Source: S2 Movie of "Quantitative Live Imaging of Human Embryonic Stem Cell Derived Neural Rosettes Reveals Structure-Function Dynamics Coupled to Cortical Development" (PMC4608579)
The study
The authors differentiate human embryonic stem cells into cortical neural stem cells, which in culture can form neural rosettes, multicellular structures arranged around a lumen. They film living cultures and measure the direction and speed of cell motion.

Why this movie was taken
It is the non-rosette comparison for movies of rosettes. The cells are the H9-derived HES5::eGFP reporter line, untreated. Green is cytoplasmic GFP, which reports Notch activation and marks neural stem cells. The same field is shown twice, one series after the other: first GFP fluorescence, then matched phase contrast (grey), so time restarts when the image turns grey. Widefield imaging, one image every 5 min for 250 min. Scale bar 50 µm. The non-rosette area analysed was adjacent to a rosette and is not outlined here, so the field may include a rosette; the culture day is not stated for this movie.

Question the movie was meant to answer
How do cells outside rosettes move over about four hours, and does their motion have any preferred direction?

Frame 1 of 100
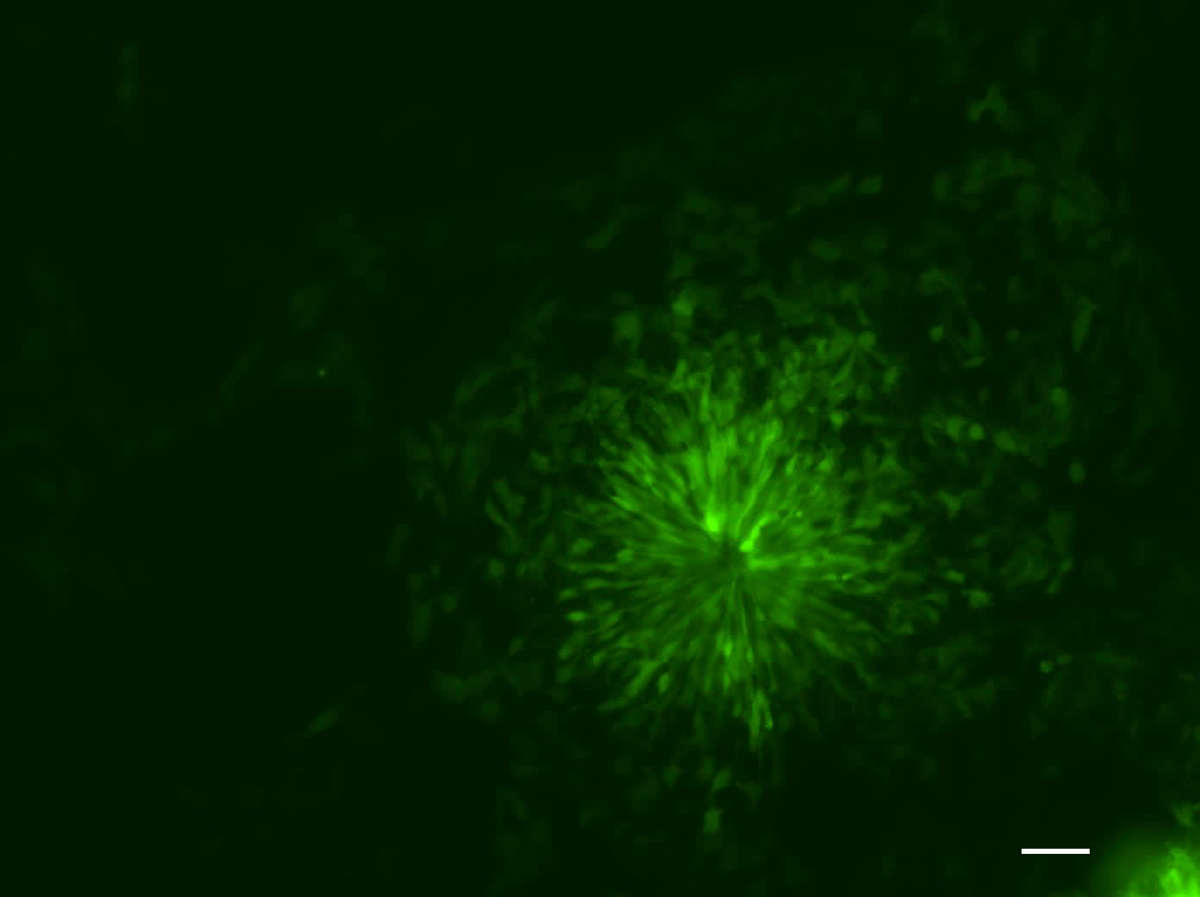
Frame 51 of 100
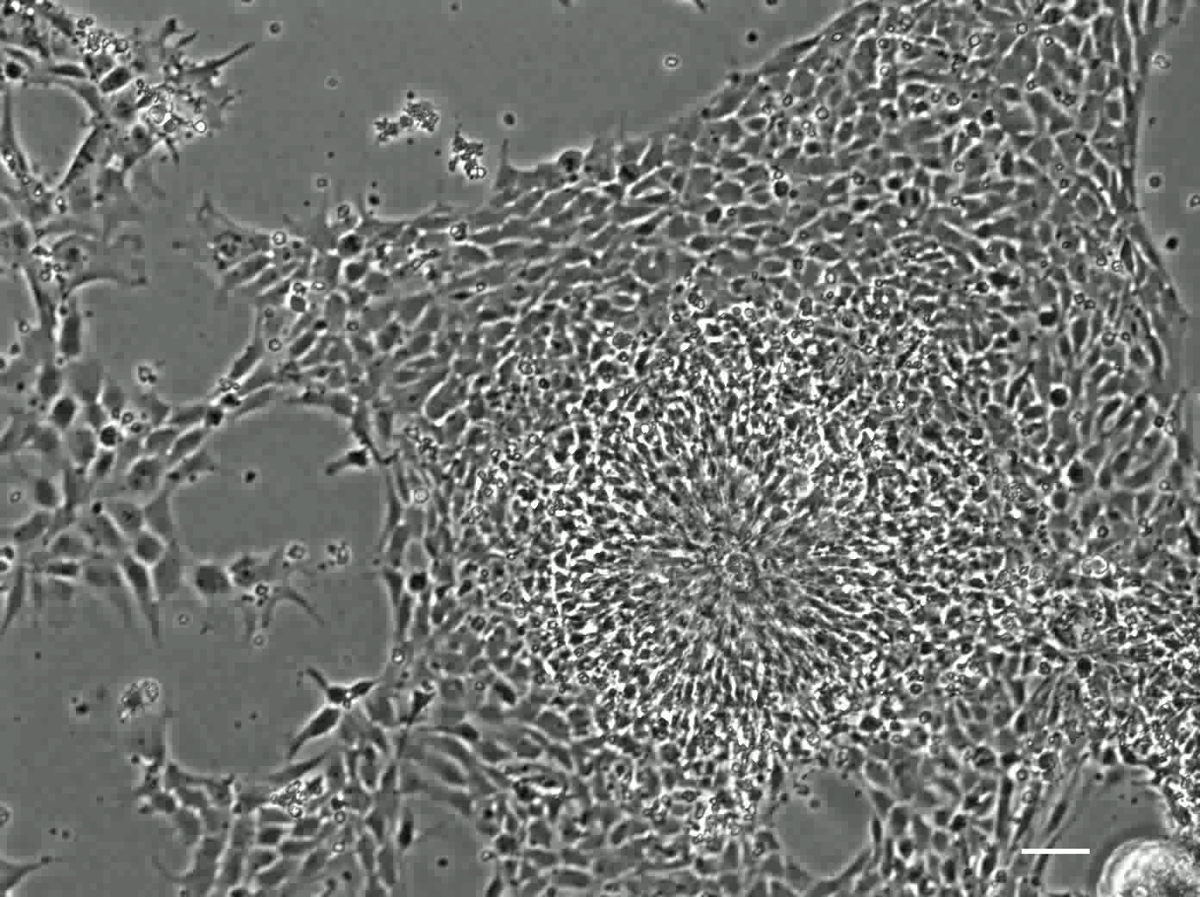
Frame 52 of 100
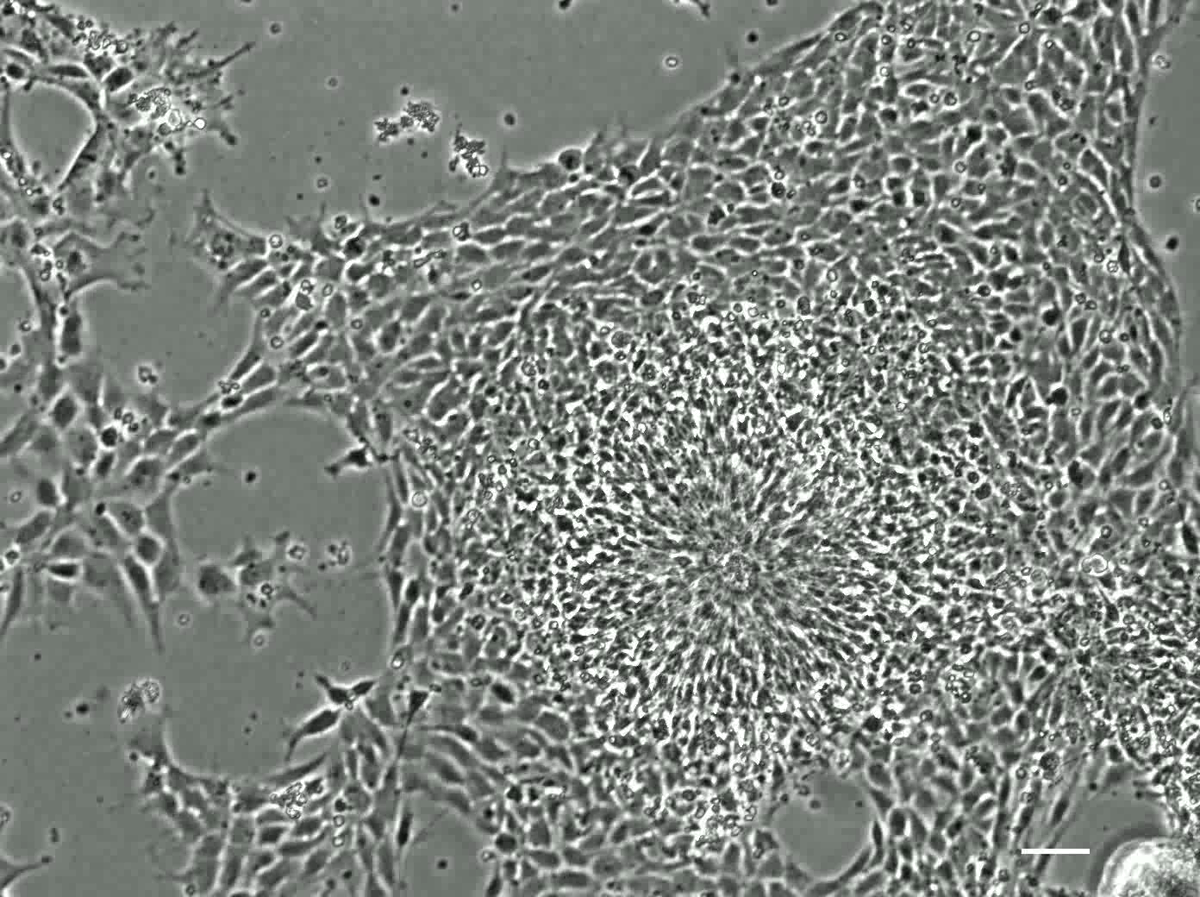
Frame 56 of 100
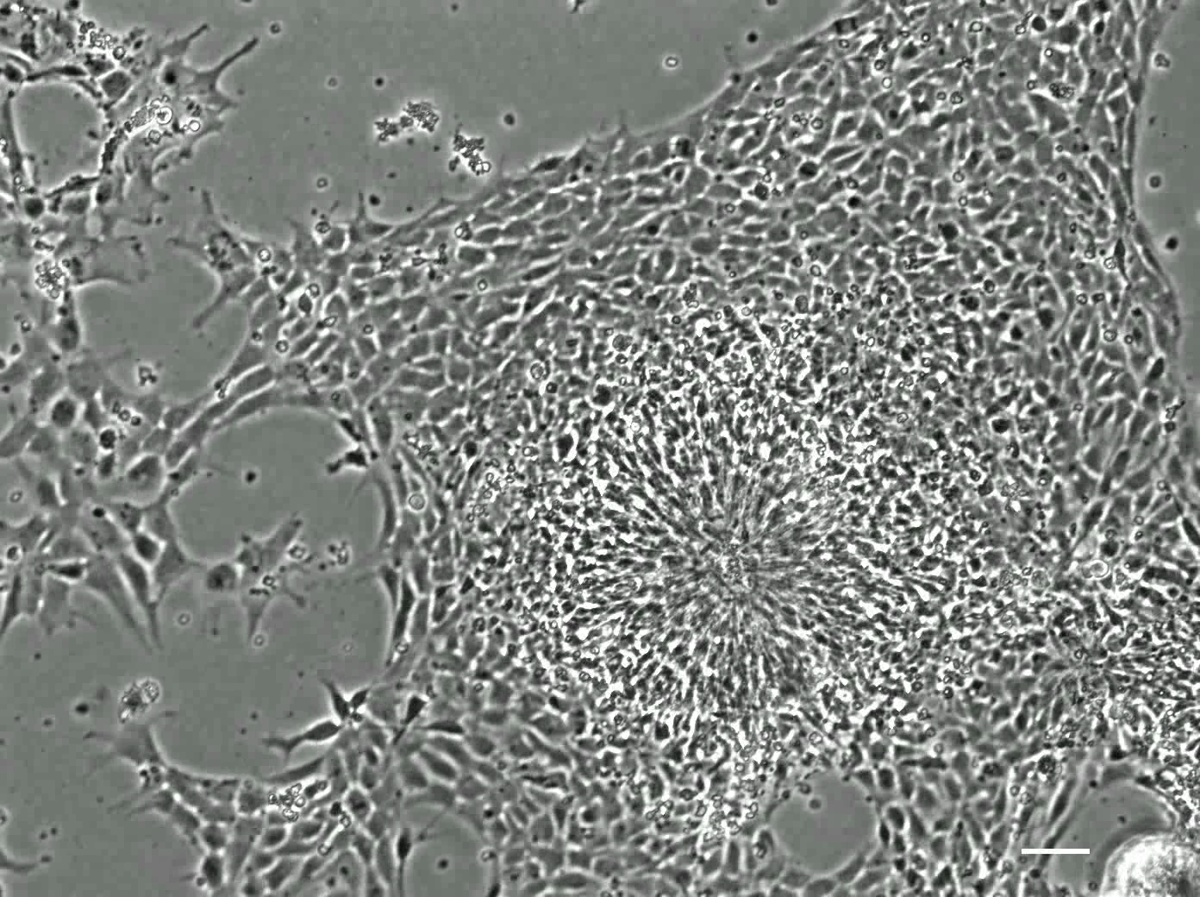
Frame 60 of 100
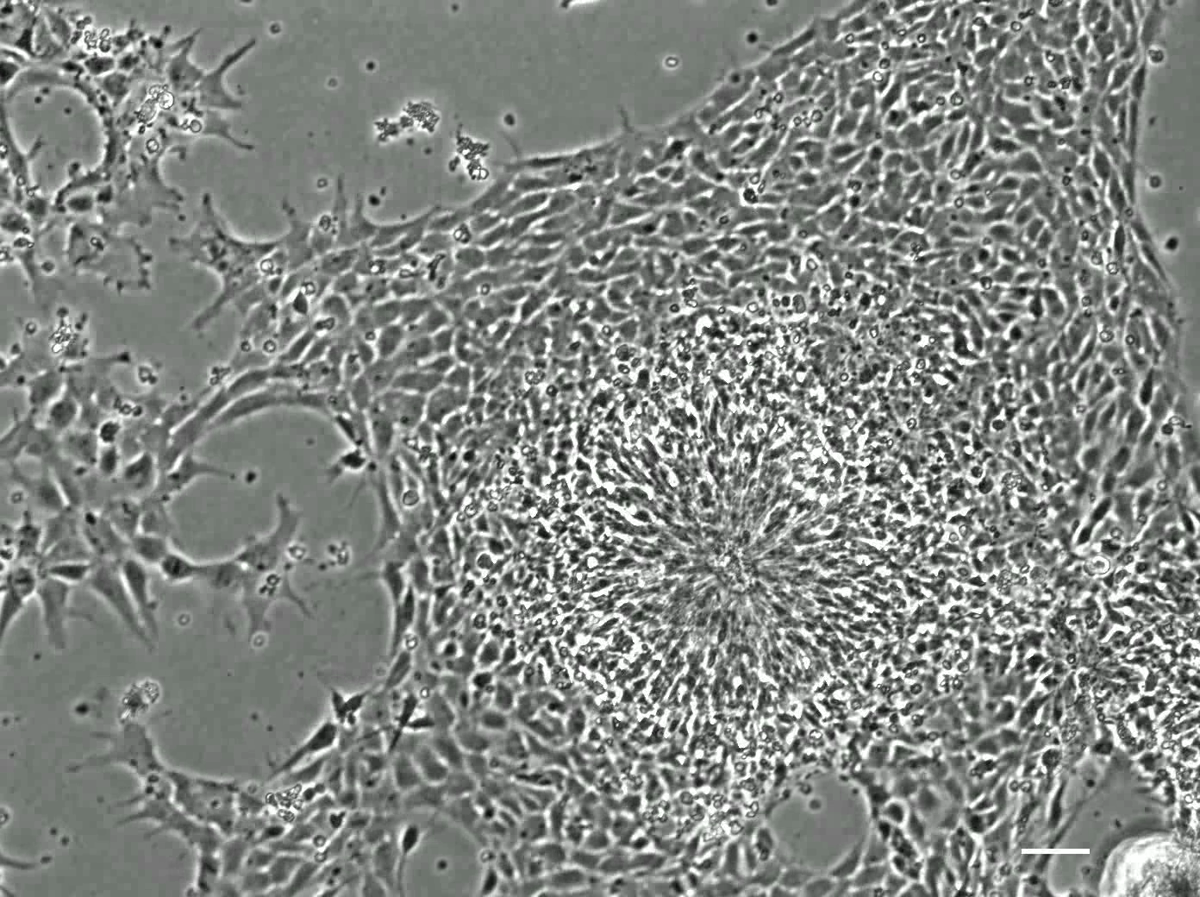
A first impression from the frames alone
A rosette-like focus in phase contrast that has little HES5-GFP. Seen: in phase, cells converge on a second, smaller focus beside the main rosette. The same region in the matched GFP series holds only scattered dim cells, far below the main rosette and the corner aggregate. If the focus is a real rosette, radial order and HES5 activity are separable here. Inference: it could be a young rosette that has not switched HES5 on, an old one losing Notch activity, or a different cell type. Its lower thickness could account for part of the dimness. The background treats rosettes as reporter-positive stem cell structures, so this mismatch is unexplained.

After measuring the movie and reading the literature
A small, dim rosette-like spot beside a rosette
In one film, a small, loosely organised cluster of cells beside a large bright stem-cell rosette points to a common centre and carries weak rather than absent Notch-reporter signal, but its cells were not shown to move like those of a rosette.

What is missing comes first. No staining, thickness or long film exists for this spot, and the one functional test I could run did not support a working rosette: cell motion is no more radial than at 8% of 565 sheet positions (41°, against 26° in the main rosette), and GFP motion is not radial (43.6°).

What is seen: one focus in one field. In phase, cells point toward a centre about 270 µm from the main one throughout the series, with positive order in 50 of 50 frames. Order is about half that of the main rosette, 0.32 against 0.60. Tissue rims score as high. In continuous tissue, requiring that all directions contribute, the focus ranked first with seven of eight sectors radial, by a small lead (0.312 over 0.303) and with criteria chosen after the plain score failed; a smoother version gave six of eight. I saw no clear lumen. It is rosette-like, not a proven rosette.

GFP there is about 11% of the main rosette's above background. Yet it is a local maximum, brighter than the ring around it and than 87% of tissue at the same distance, and some late frames show a faint star of GFP cells. The reporter is weak, not absent. Widefield signal also adds up with thickness, which was not measured. That order and HES5 are separable does not follow from this spot.

Other movies: I measured two. In the E-RG movie five of the six strongest phase peaks lie below the median GFP, and one is bright; all four rosettes measured there, the large one included, are dimmer than their surroundings, unlike this focus. In the M-RG movie one rosette with an open lumen has displayed GFP of zero in 95% of pixels and order 0.30, with controls near zero, though other annuli gave 0.13-0.18. Clipping, reporter silencing and identity are untested. Three further movies were viewed only.

The paper draws this field in Fig 1B and places its non-rosette outline just above the focus, by my mapping. It annotates from phase and does not comment on dim rosettes in the passages read. The nearest paper, from the same laboratory, describes HES5 rising and falling with rosette stage beside HES5-negative cells; only the side-by-side live view is left as new.

Verdict: a real, weak radial focus with low reporter, probably a small or partial rosette; cause and stage cannot be told.

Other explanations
1. Chance or mechanical convergence of cells where the spread of the main rosette meets the right-hand mass and the gap below: about 28%. For: lead of 0.312 over 0.303 and sheet-like motion. Against: order in 50 of 50 frames and 7 of 8 sectors.
2. Truly HES5-low rosette of another state (late and losing Notch, pre-HES5, or non-CNS): about 10%. For: GFP 11% of the main rosette. Against: GFP above the local sheet. Culture day and markers unknown, thickness uncorrected.
3. Reporter silencing, or focus and thickness effects in widefield imaging, making an ordinary rosette look dim: about 7% as the sole cause, a likely contributor. Not testable here; compression and display scaling limit low GFP values.

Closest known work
Nearest, PMC4383005 (opened in passages): same HES5::eGFP reporter and laboratory. HES5 is widely on by day 12, present in rosettes at day 14, and at the M-RG stage confined mainly to lumens and distal regions; HES5-negative cells coexist and can be non-CNS. Same: HES5 level varies with stage and cell. Left as new: only that a bright and a dim radial focus sit side by side in one live field.
PMC3651093 (opened, abstract and introduction passages): mouse cells; CSL loss spares early apical specification but rosettes are not maintained, and Notch inhibition breaks rosettes. Differs: perturbation, no HES5 reporter in the passages read.
PMC7593581 (opened in passages; abstract): rosette formation is stochastic and unsynchronised. Differs: no HES5 comparison in the passages read.

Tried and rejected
The plain radial score did not isolate the focus; an interior mask and sector completeness, chosen afterwards, were needed. A first motion test against six hand-picked controls looked positive (41.0° versus 43.6-46.7°) but faded against 565 centres (8%). GFP motion was negative (43.6°). GFP orientation scores are unreliable in dim areas, where compression blocks give strong false peaks. Bleaching rejected: GFP at the focus is stable. Gross misregistration unlikely: the main centre agrees in both channels within a few pixels. The idea that small rosettes are dimmer as a rule was not kept: in S1 one small rosette is bright and the large one is also dimmer than its surroundings.

